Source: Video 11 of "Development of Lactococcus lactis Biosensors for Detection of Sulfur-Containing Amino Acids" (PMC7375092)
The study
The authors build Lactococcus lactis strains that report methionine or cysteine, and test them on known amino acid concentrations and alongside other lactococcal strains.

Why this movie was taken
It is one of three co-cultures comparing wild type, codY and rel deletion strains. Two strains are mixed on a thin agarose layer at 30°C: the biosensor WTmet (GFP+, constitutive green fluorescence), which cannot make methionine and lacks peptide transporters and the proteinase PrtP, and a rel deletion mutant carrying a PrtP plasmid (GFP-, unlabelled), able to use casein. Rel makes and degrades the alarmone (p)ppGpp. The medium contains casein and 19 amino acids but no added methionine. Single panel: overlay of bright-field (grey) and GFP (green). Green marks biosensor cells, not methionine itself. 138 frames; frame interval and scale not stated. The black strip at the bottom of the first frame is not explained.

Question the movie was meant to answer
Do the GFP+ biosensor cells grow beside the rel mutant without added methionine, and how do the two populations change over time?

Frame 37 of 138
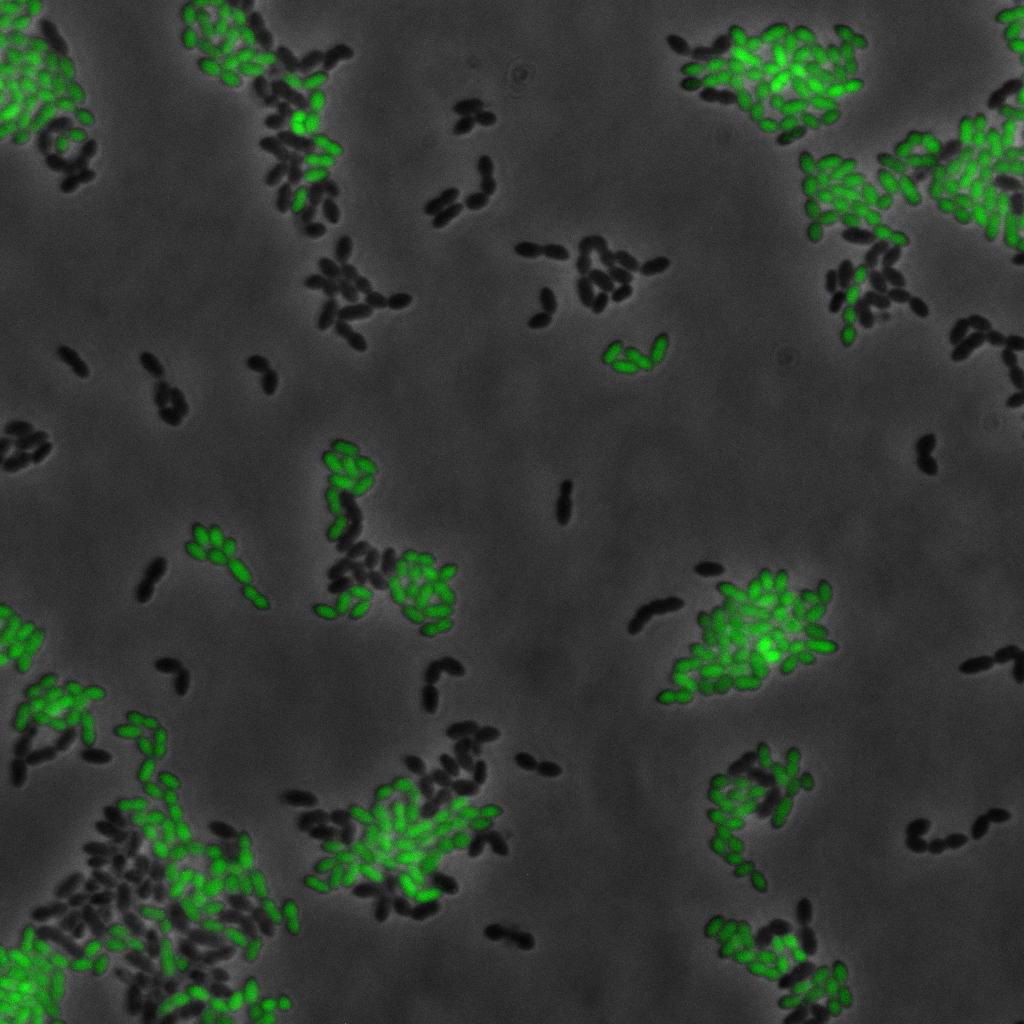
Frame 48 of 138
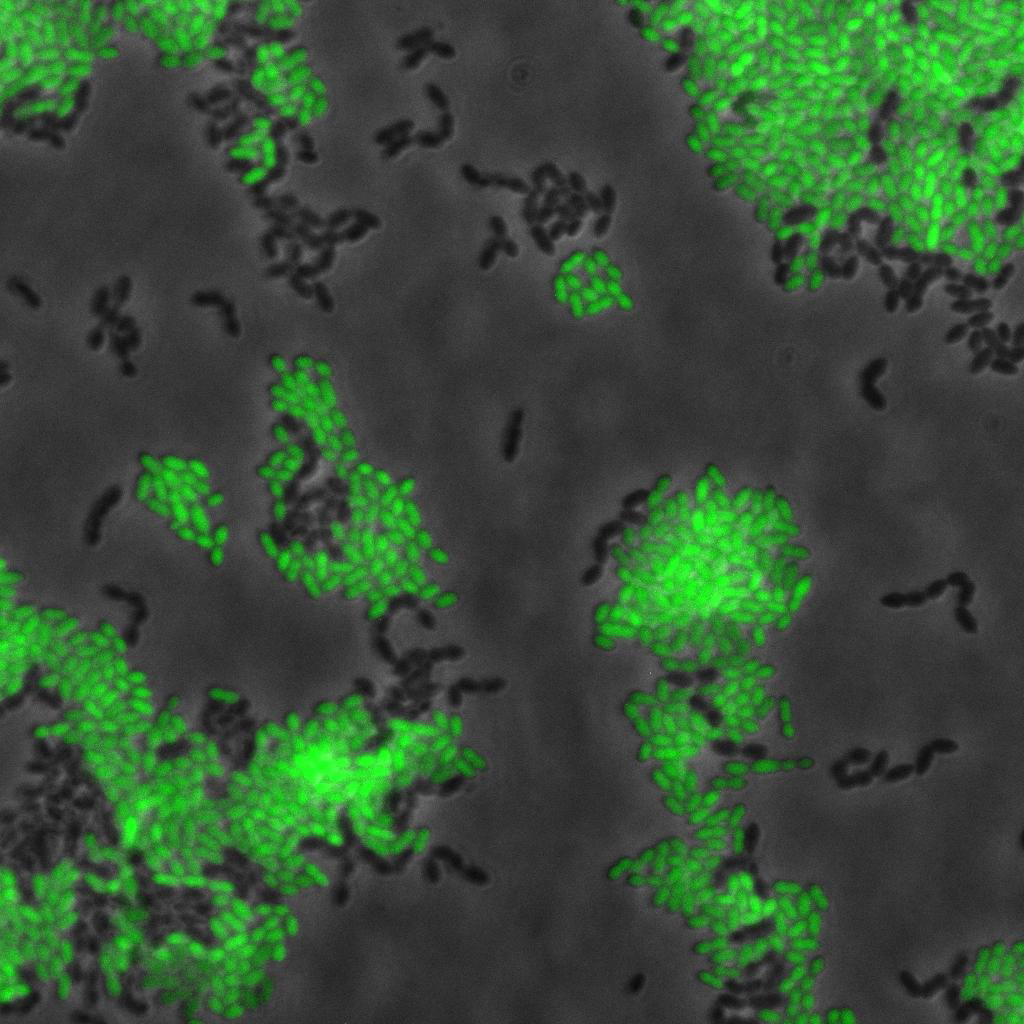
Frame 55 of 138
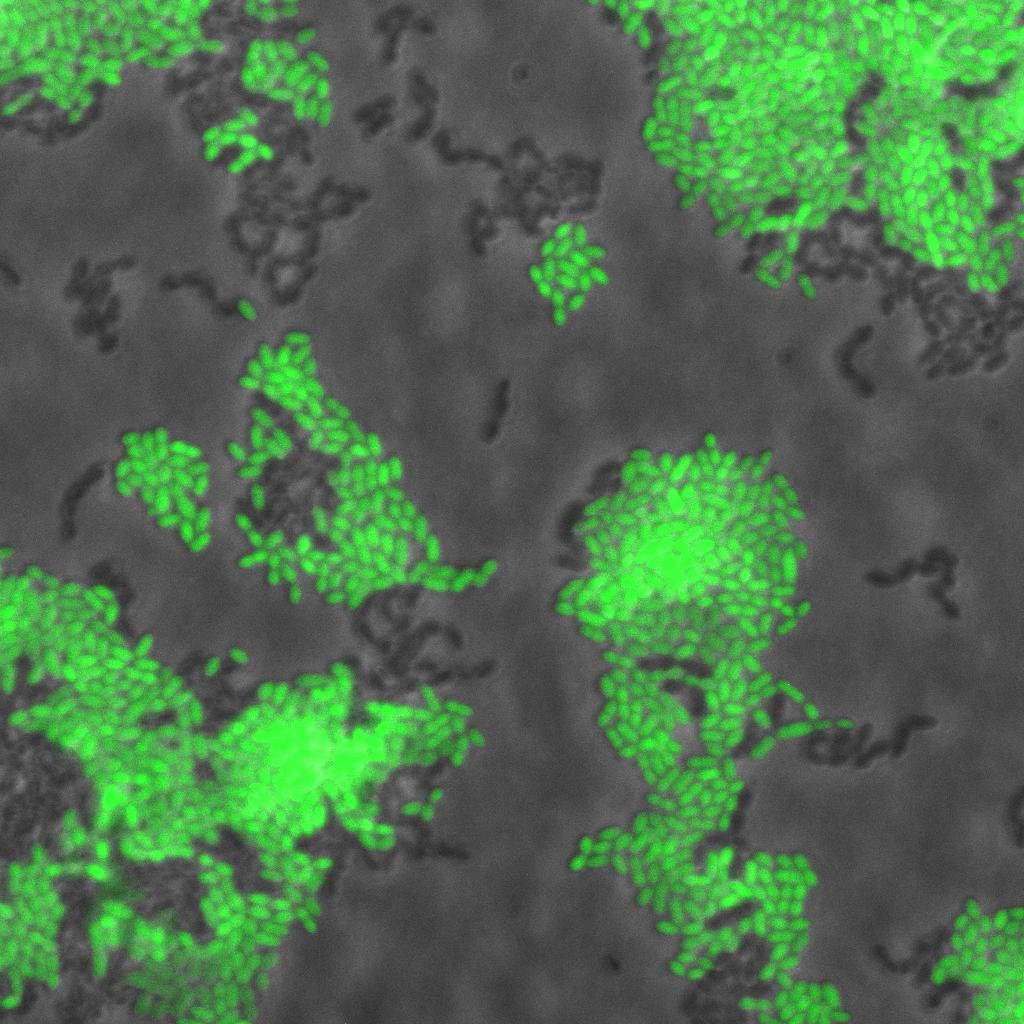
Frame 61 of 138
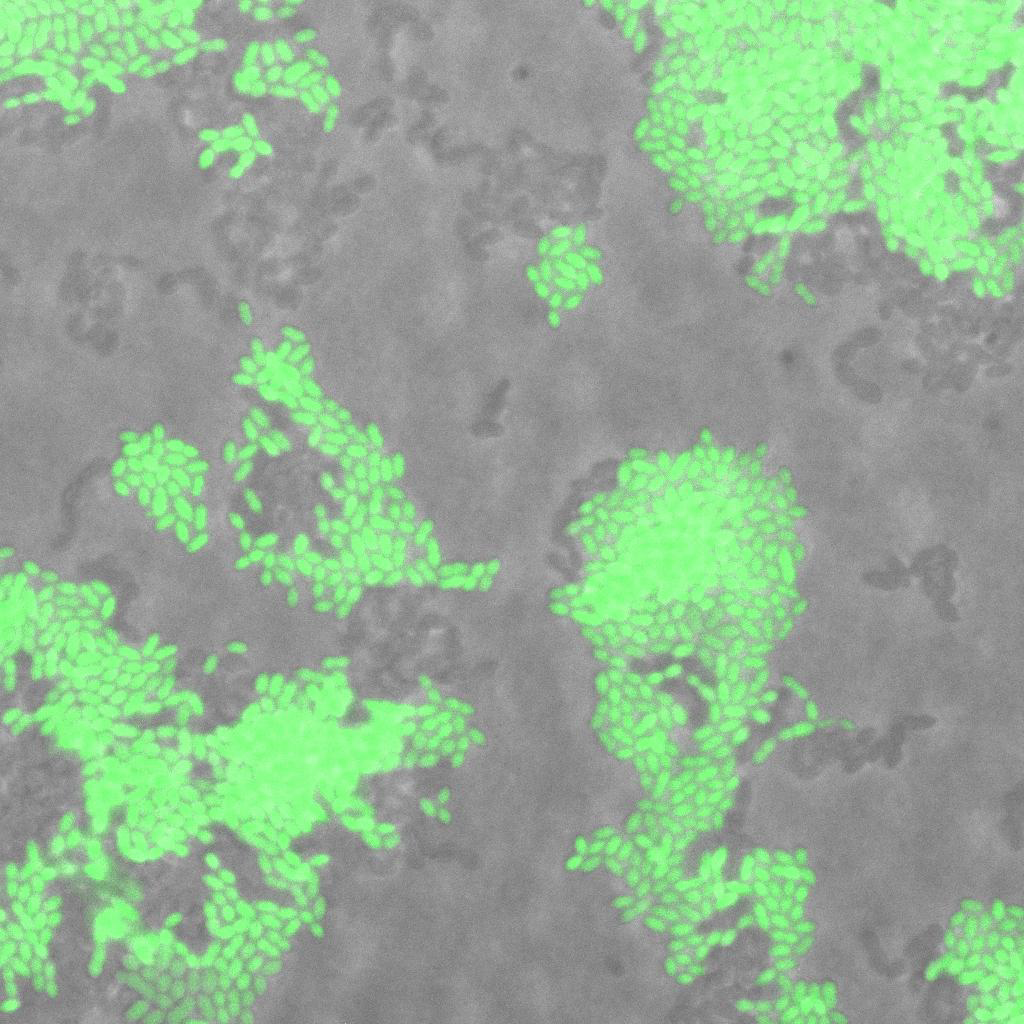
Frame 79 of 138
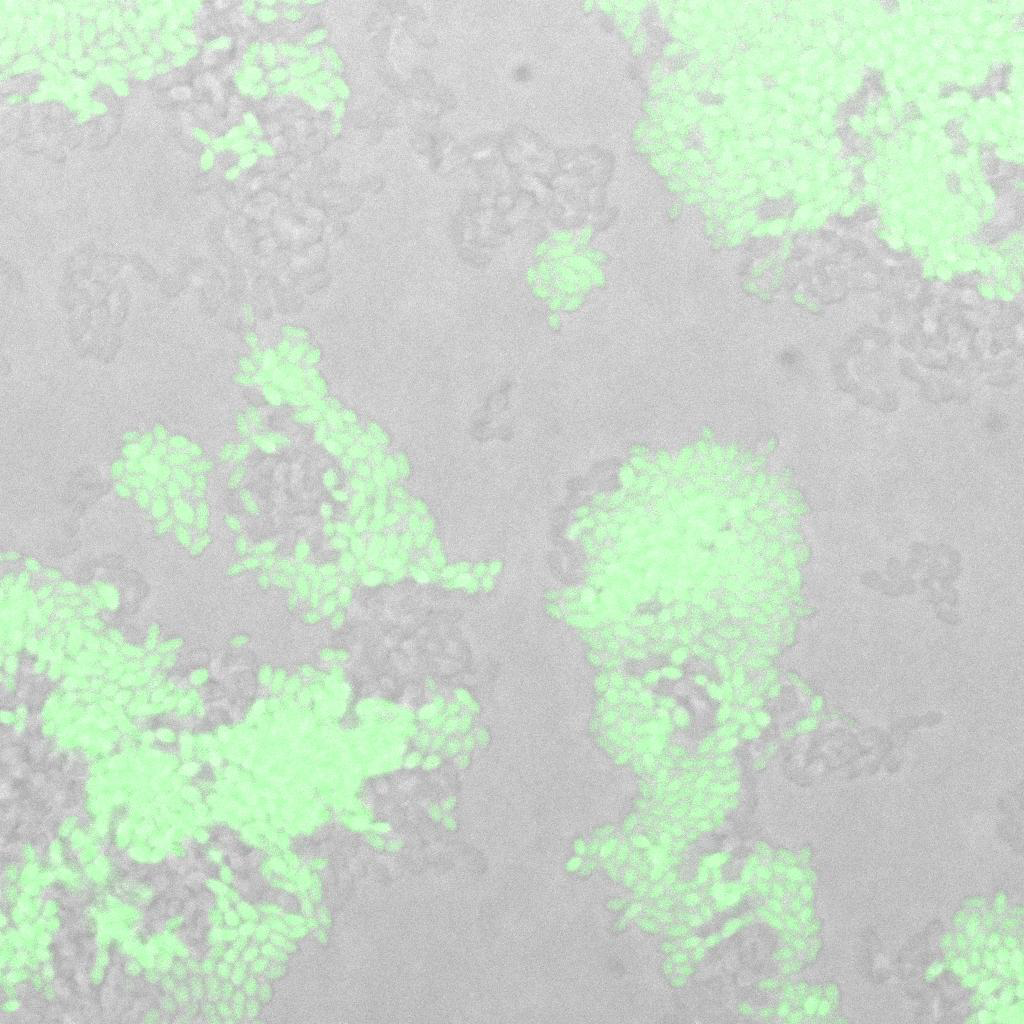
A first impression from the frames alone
Biosensor colonies stop almost together while rel chains keep growing. Frames show colonies of very different size and crowding reaching nearly fixed outlines between about frames 51 and 61, with open agarose still around them. Rel chains lengthen and coil until about frame 71. Local crowding should stop colonies at different times, so a shared diffusible limit is likely. Inference: a finite methionine pool runs out, and rel cells escape this through casein peptides or their own synthesis. Different acid tolerance of the two strains is an equally testable reading.

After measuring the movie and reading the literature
Sensor bacteria halt together; helper bacteria keep growing
In one film, five colonies of a methionine-dependent sensor strain, small and large alike, stop growing within about two frames of each other while chains of the neighbouring helper strain keep growing, just as the medium begins to cloud; the cause was not tested.

No test in these films can name the cause: pH was not measured, and neither buffer nor methionine was added. What can be shown is the timing.

In the rel co-culture, 5 of 5 measured biosensor colonies, about 16-fold apart in area, bend between frames 50 and 52.5 at each of three thresholds, from 6-11.5 % growth per frame to 0-2 %. Two small ones lie in open agarose, so crowding is not the common cause. Three of three fitted rel chains do not slow at that moment (1.7-3.4 % per frame before, 2.3-4.7 % after). A fourth had flat length at frames 50-56 while it folded, then lengthened again. Rel chains extend until about frames 68-72. A change of frame interval would have slowed rel too, so it is rejected.

The first reader missed a change in the medium. The background brightens fourfold as a smooth sigmoid, 1 % complete at frame 44, 7 % at frame 51 and 92 % at frame 67. The biosensor stops at its onset. Casein precipitating in acid would explain it, but that is inference. Clouding appears in 4 of 5 casein movies opened and not in the casein-free one.

The other movies disagree about the cause. In WW4 and NCDO176 (2 of 2) the biosensor slows near clouding onset, but gradually, and the producer's area flattens earlier, though that whole-field measure is weak. In WT PrtP+, 3 of 3 colonies, which can feed on casein, slow at about frames 28-30, slightly before visible clouding. In codY, the only other movie where the biosensor stops first, there is no clouding, which favours exhausted methionine. Published MG1363 cultures still grow at pH 5.1 and 4.8 at more than half their best rate (PMC3700934), so pH alone should not stop growth so sharply.

I hold a shared field-wide limit at about 85 %. An acid- or casein-linked stop and used-up methionine are level, at about 40 % each. Rel making its own methionine is unlikely, because the paper describes L. lactis as a methionine auxotroph; casein peptides are the likelier escape.

The nearest known work is the source paper. Fig. 5 shows this co-culture only at 0 and 7 h, and the text reports that rel deletion promotes biosensor growth. I found no mention there of the stop, the clouding or pH. What is new is the timing in one movie. A special tolerance of the rel mutant remains a guess (about 18 %) until buffered pads and matched WT controls are filmed.

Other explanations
1. Methionine supply used up (first reader), about 40 %. For: WTmet needs methionine and lacks PrtP and peptide transporters; a sharp synchronous stop is what an exhausted pool would give; in the codY movie the biosensor stops without clouding (whole-field green 0.0695 at f16, 0.0887 at f31, 0.0916 at f52, 0.0916 at f94) while codY dark area rises from 0.0261 (f28) to 0.0415 (f94) (1 biosensor and 2 codY colonies seen). Against: rel is still growing and should go on leaking methionine, yet biosensor growth falls to 0-2 %; the stop coincides with clouding onset; in WT PrtP+, casein-fed cells also slow near clouding. Rel making its own methionine is unlikely, since the paper calls L. lactis a methionine auxotroph; peptides from casein are the likelier escape. Untested.
2. Another amino acid or uptake limit that casein peptides bypass, or a combination of acid and methionine limits, about 15 %. Untested. Glucose exhaustion is disfavoured because rel keeps growing.
3. Crowding as the common cause, under 5 %: contradicted by the small colonies in open agarose.
4. Artefact (display scaling, end of drift, splice, interval change), about 3 %: three thresholds agree and rel does not slow. Phototoxicity specific to GFP cells is not excluded.

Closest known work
Nearest opened paper: the source, PMC7375092. Same: same movie, biosensor growth limited by methionine, promoted by rel deletion. Different: endpoints only. Left as new: the common knee of 5 of 5 biosensor colonies, continued growth of rel chains, and the coincidence with clouding onset.
PMC3700934 (opened): MG1363 grows more slowly but still grows at pH 5.1 and 4.8; cites acid-response work that includes relA. Bulk, pH-controlled, no co-culture, no rel mutant.
PMC7163014 (opened in part): genomes of secreting strains; the passages read have nothing on arrest.
PMC4415405 (not opened, listing): diffusion in lactococcal colonies in model cheese; the abstract opening does not concern arrest.
From memory, not opened: acid-resistant L. lactis mutants mapping to relA (Rallu and colleagues); a lead only. Searches in checks returned no paper reporting this event.

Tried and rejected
Not runnable here: pH, buffer, methionine addition, inoculum-ratio series. No tool calls remained to open Videos 5 and 8.
No output, not used: first multi-movie drift script, optical-flow dilatation.
Results against my reading: codY biosensor stops without clouding; WT slows slightly before clouding; the fourth rel chain's length is flat at f50-56; in WW4 the producer's dark area flattens at about f55-61 (0.1076, 0.1069, 0.1101) and in NCDO176 at about f31-37 (0.0907-0.0919), before the biosensor slows, the opposite order. Those whole-field dark areas are confounded by green overlap and, after clouding, by threshold failure, but they are reported, not dismissed. NCDO176 and WW4 green areas may be biased by glow and saturation. Whole-field codY values before about f20 are affected by drift.
Rejected as measures: GFP area after about f60; rel mask area after f58; one of the WT colony footprints (lower left), which fluctuates after f31.
Rejected explanation: frame-interval change.

